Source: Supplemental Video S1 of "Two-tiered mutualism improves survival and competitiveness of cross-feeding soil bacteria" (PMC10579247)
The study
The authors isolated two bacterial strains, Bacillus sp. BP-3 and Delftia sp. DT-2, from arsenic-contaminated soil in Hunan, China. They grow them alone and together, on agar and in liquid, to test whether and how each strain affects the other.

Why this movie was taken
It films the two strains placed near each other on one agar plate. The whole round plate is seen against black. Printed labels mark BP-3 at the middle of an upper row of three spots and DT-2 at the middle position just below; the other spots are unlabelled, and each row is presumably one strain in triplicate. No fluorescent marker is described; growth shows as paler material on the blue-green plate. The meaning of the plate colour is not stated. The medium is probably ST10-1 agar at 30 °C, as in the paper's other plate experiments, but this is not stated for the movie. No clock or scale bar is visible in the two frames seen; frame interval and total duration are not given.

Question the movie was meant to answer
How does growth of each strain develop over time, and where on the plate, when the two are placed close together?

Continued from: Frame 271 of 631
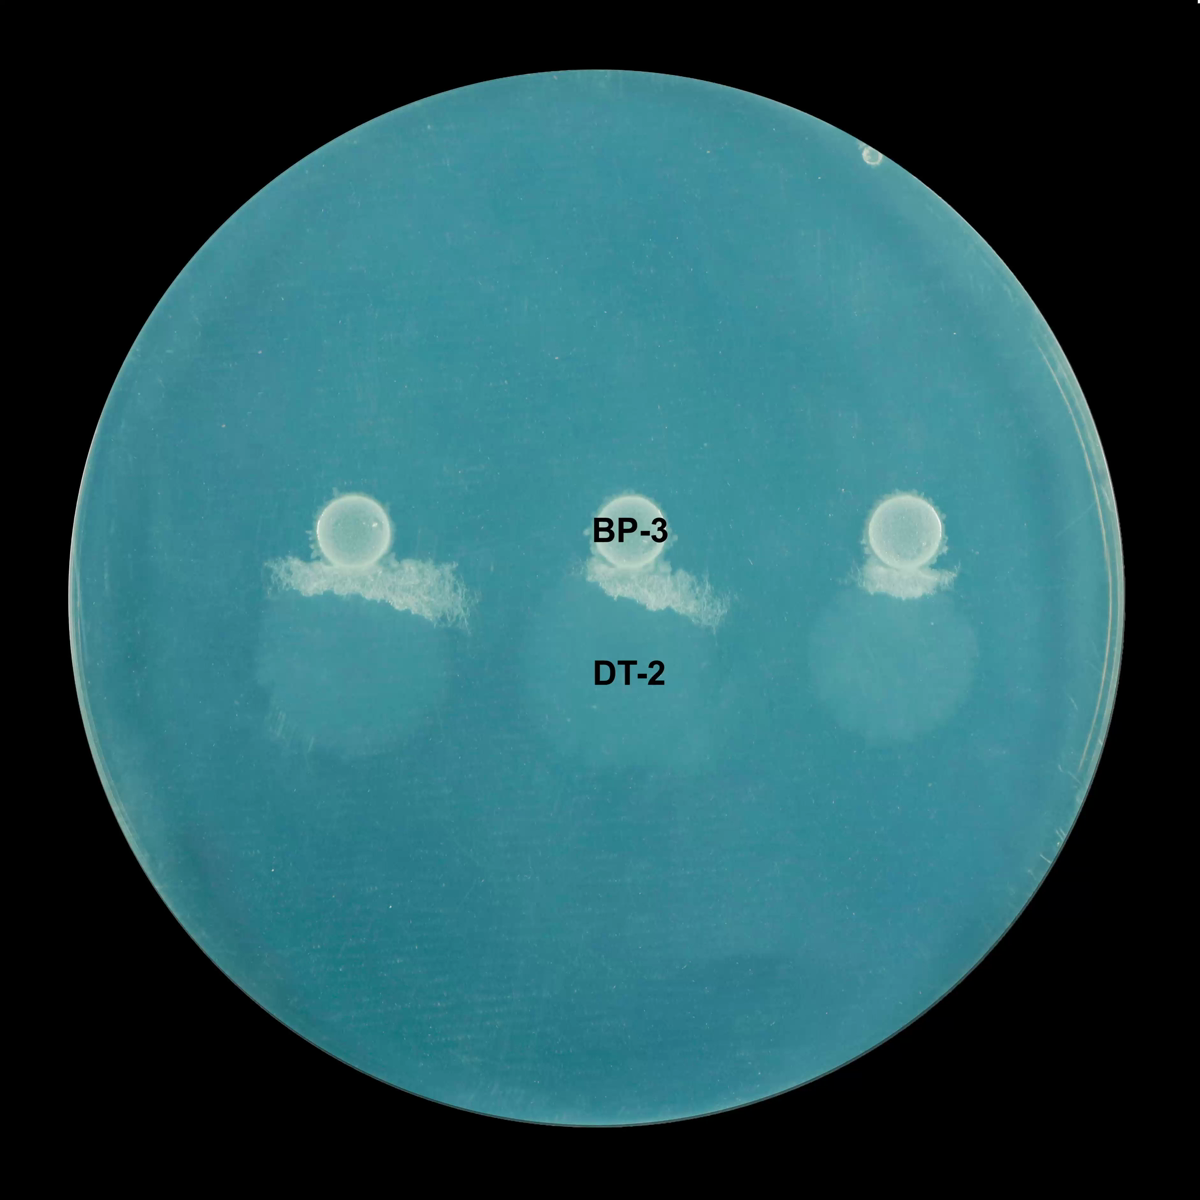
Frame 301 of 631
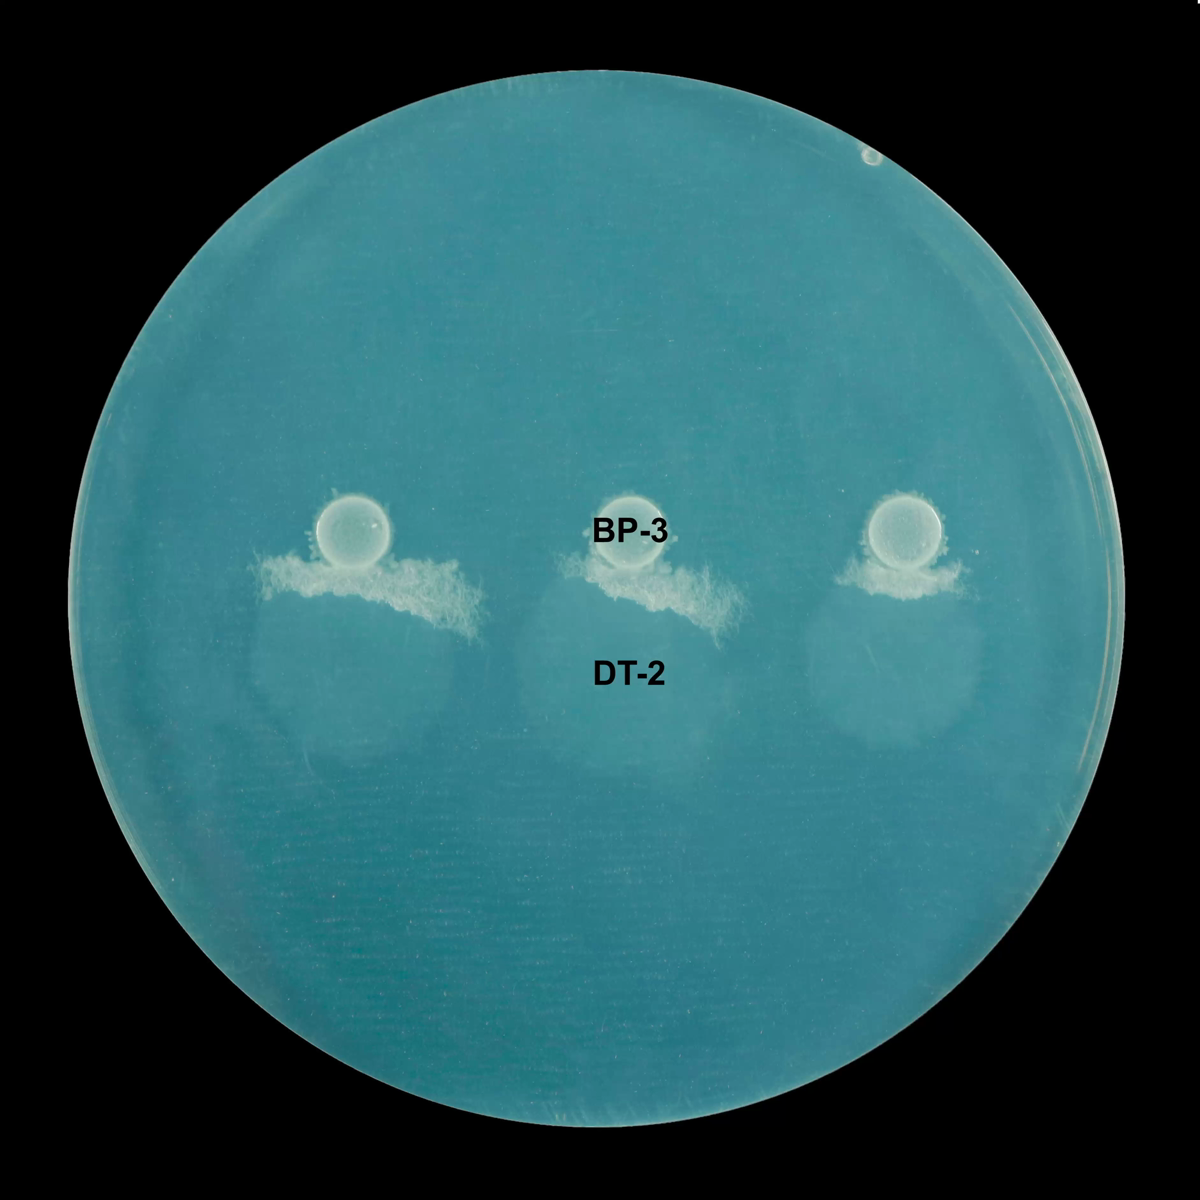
BP-3 keeps extending along DT-2's border, and all three colonies now take part. The right band, which looked static in the last note, lengthens by roughly a quarter, sending fine tips out on both sides. The left and middle bands also grow at both ends, by smaller fractions of their greater lengths. The ends gain broadly similar distances in all three pairs, so the shorter right band probably reflects a later start or fewer early branches rather than a weaker response to DT-2.

The bands' central edges facing DT-2 hardly advance, while the longer tips curve down beside its flanks. This again fits spreading favoured near DT-2 but restrained at its margin, though easier access to fresh agar at the ends could add to it. The BP-3 cores and far-side fringes change little, so the stimulus, whatever it is, still acts locally.

DT-2 creeps outward slightly along its free edges and shows no clearing beside BP-3.

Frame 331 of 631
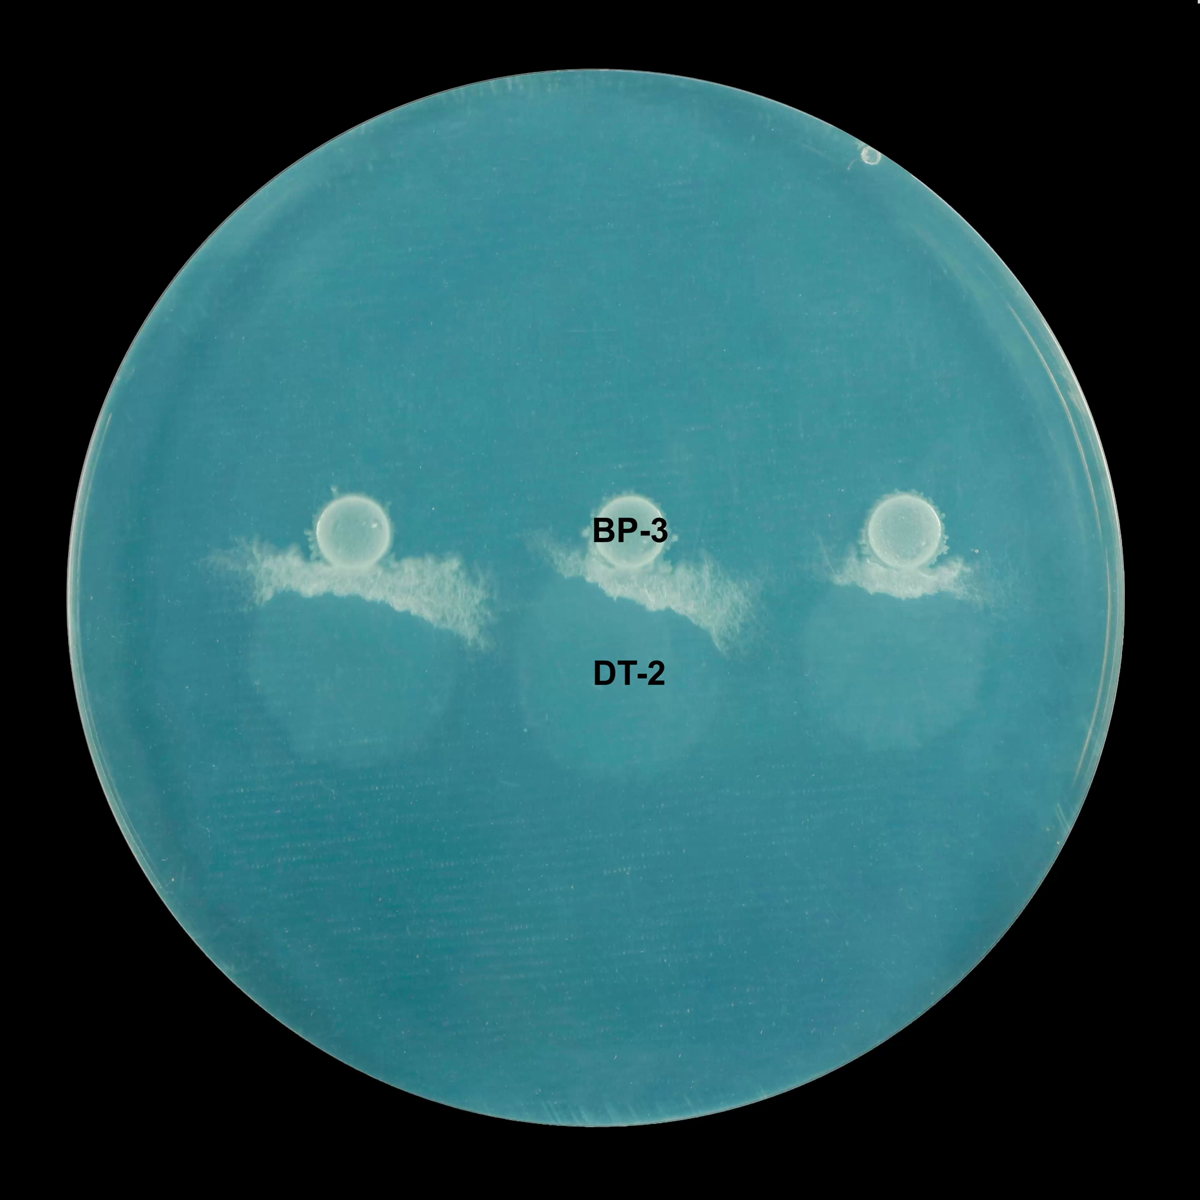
BP-3 opens new ground from the ends of its bands. At the left colony's outer end, and at the middle colony's end on the same side, feathery outgrowths appear beyond the former edge in the second half of the interval, and the right colony sends sparser wisps out on both sides. Their branched form fits migrating groups or chains of cells leaving the dense band. Their faintness does not show that few cells are present, nor their sudden appearance that they moved fast, because the movie fades from one still photograph into the next.

The left and middle outgrowths head outward and slightly away from DT-2, so the earlier idea that BP-3 tracks DT-2's edge does not hold at these ends. Yet they arise from the DT-2-facing bands, while the cores' far-side fringes stay nearly still. Perhaps cells primed near DT-2 keep their mobility as they enter open agar, or the stimulating substance has diffused farther. The opposite ends of the left and middle bands gain only a little.

DT-2 changes little, and neither invasion nor clearing is visible at the border.

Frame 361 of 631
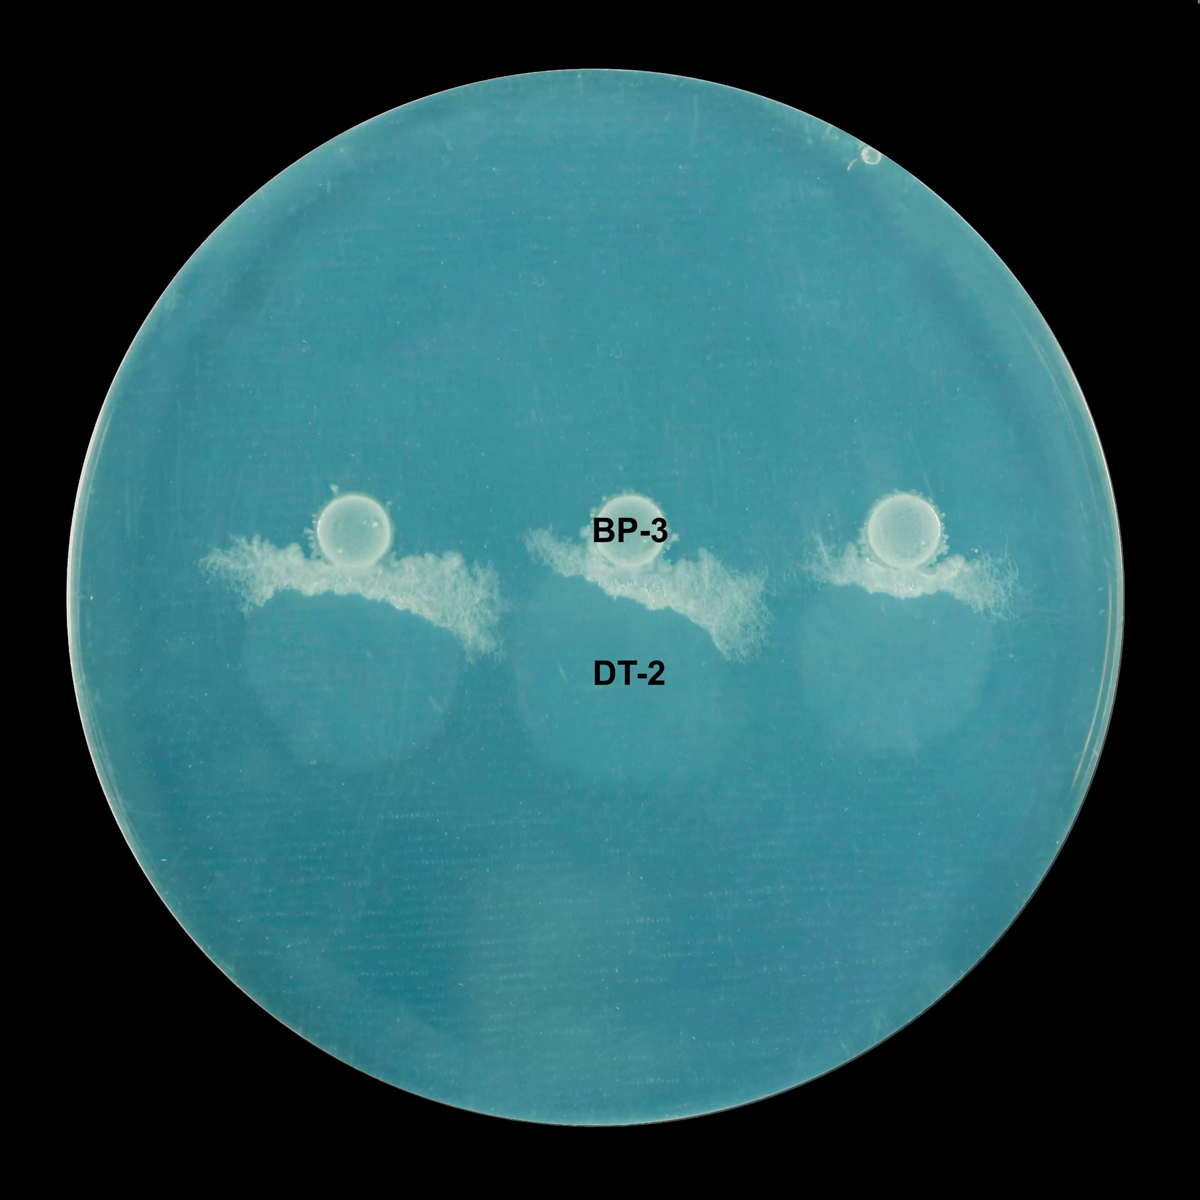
BP-3's new outgrowths now stand out as opaque, branching fans at the outer ends of the left and middle bands, without reaching any farther. This does not show pioneer cells stopping and filling in: the same fade between two photographs is still running, so branches that were already faintly present are becoming fully visible.

What the clearer view does add is their structure. Fine, separate branches at the tips grade into an opaque band behind, as expected if leading cells migrate and those behind divide, though this is a pattern in space rather than an observed sequence. The right colony's sparse wisps resolve into curled, branching tufts on both sides, so all three colonies are carrying their spread outward. The opposite ends of the left and middle bands reach modestly farther beside DT-2.

The central borders still hardly move, and the BP-3 cores and far-side fringes stay nearly static, so both the stimulus and the apparent restraint persist.

DT-2 widens slightly along its free edges without visible clearing. The diffuse paling of distant agar is probably lighting or condensation, not DT-2 growth.

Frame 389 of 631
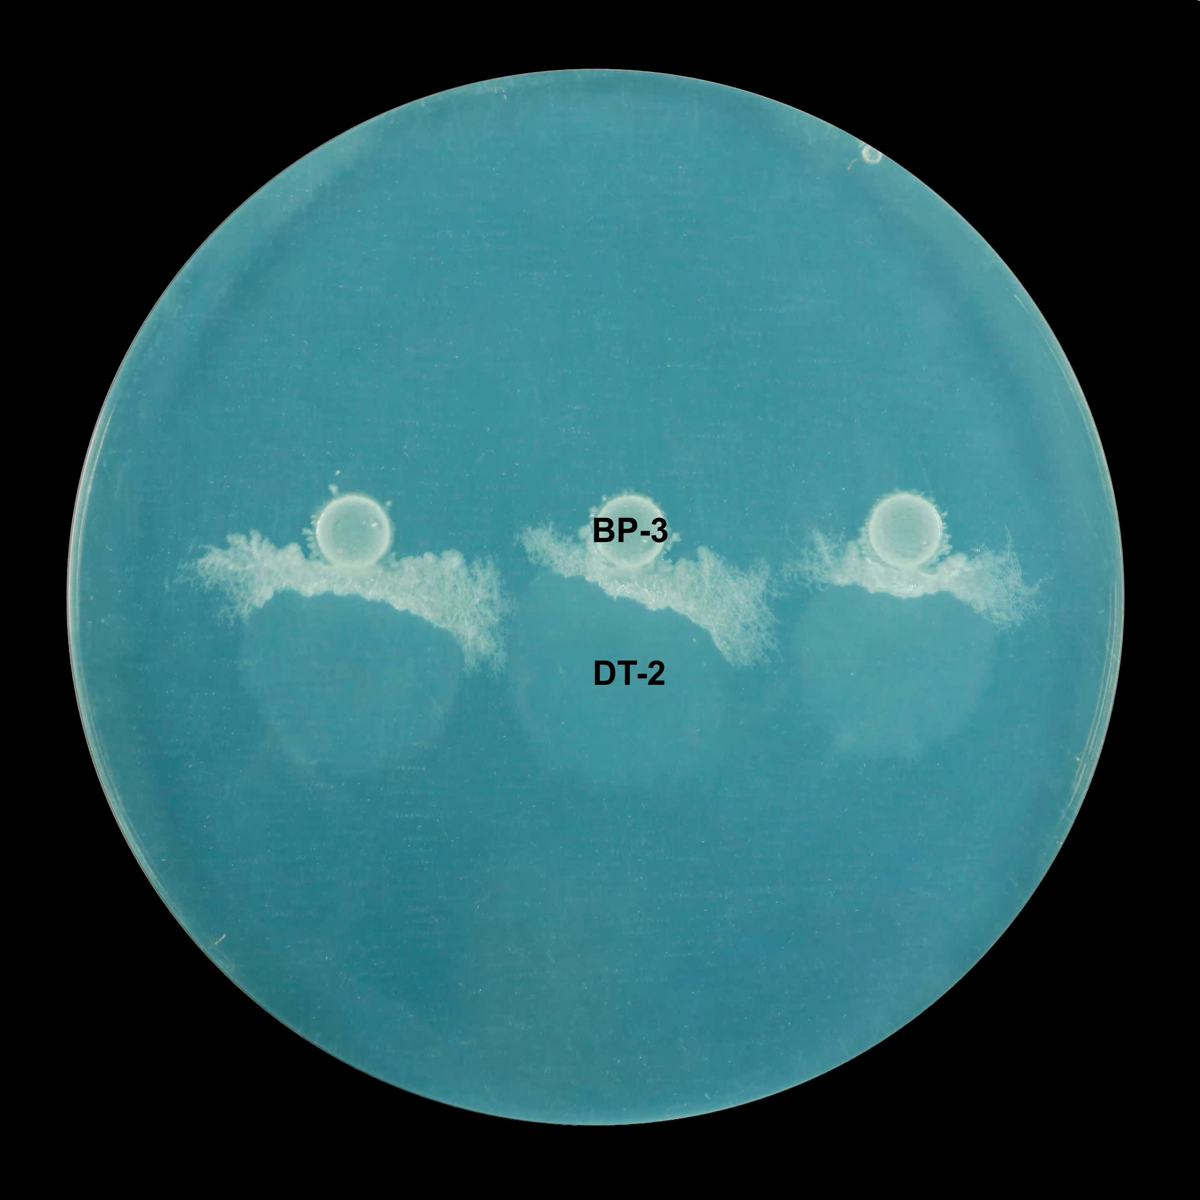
BP-3 extends again at the ends of its bands. At the left colony's outer end, fine filaments now reach beyond the earlier fan. The right colony gains most for its size, with curled, branching tips lengthening on both sides and denser tufts behind them. The left band's inner end and both ends of the middle band advance less. Cells at the tips are probably moving as chains or small groups into fresh agar, while those behind divide and fill the gaps. The newest filaments look translucent partly because the next photograph is still fading in, so they do not show a separate scouting stage that comes before filling.

Neighbouring BP-3 bands now come close to one another. Shared depletion could slow some of these ends, but the right colony still extends readily toward the middle one, so crowding by kin cannot be the whole explanation.

The BP-3 cores, far-side fringes and central borders with DT-2 barely change. DT-2 creeps out very slightly at its free margins and shows no clearing, so the restraint between them still looks local rather than lethal.

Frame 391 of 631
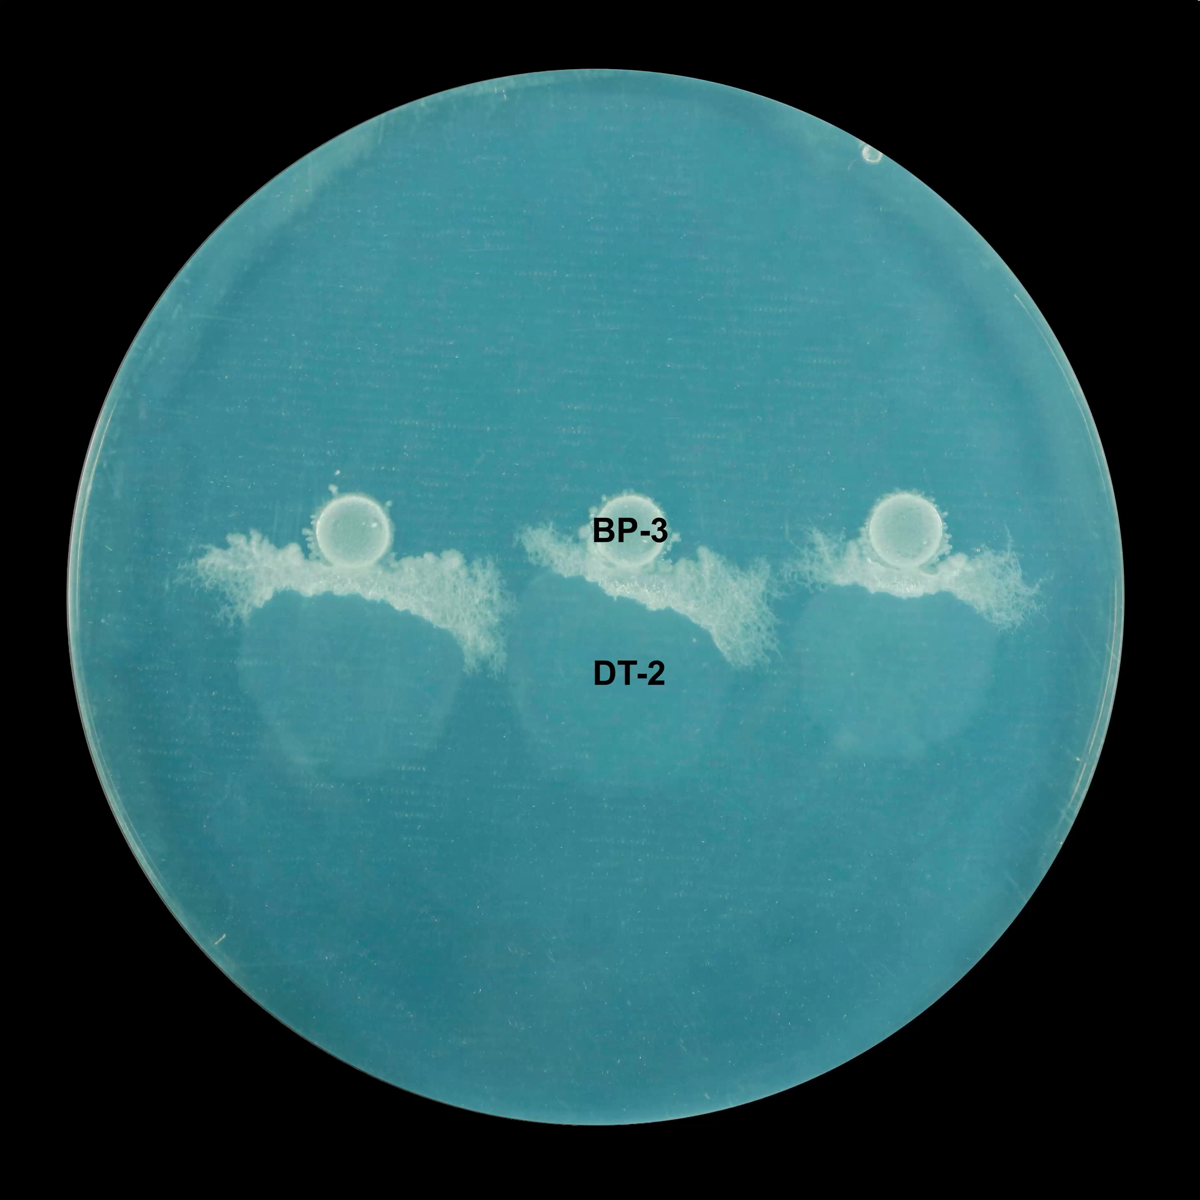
Neither strain does anything measurably new over these two frames. BP-3's cores, bands and feathery tips hold their positions in all three pairs, with at most a trace of extension at the tips. That is too short a step to show whether the current advance is continuing or pausing. DT-2 looks slightly better outlined, but this comes with a contrast change across the whole plate, so it is not evidence of growth.

The clearer outline does show how differently BP-3 behaves at its two kinds of edge. Against DT-2 its margin is compact and scalloped, while on open agar the same bands fray into fine branches. This fits BP-3 cells being crowded or restrained at the shared border while remaining mobile at the free ends, though it cannot separate physical obstruction from depletion or a short-range inhibitor. DT-2 remains a continuous thin film up to that border, with no visible clearing.

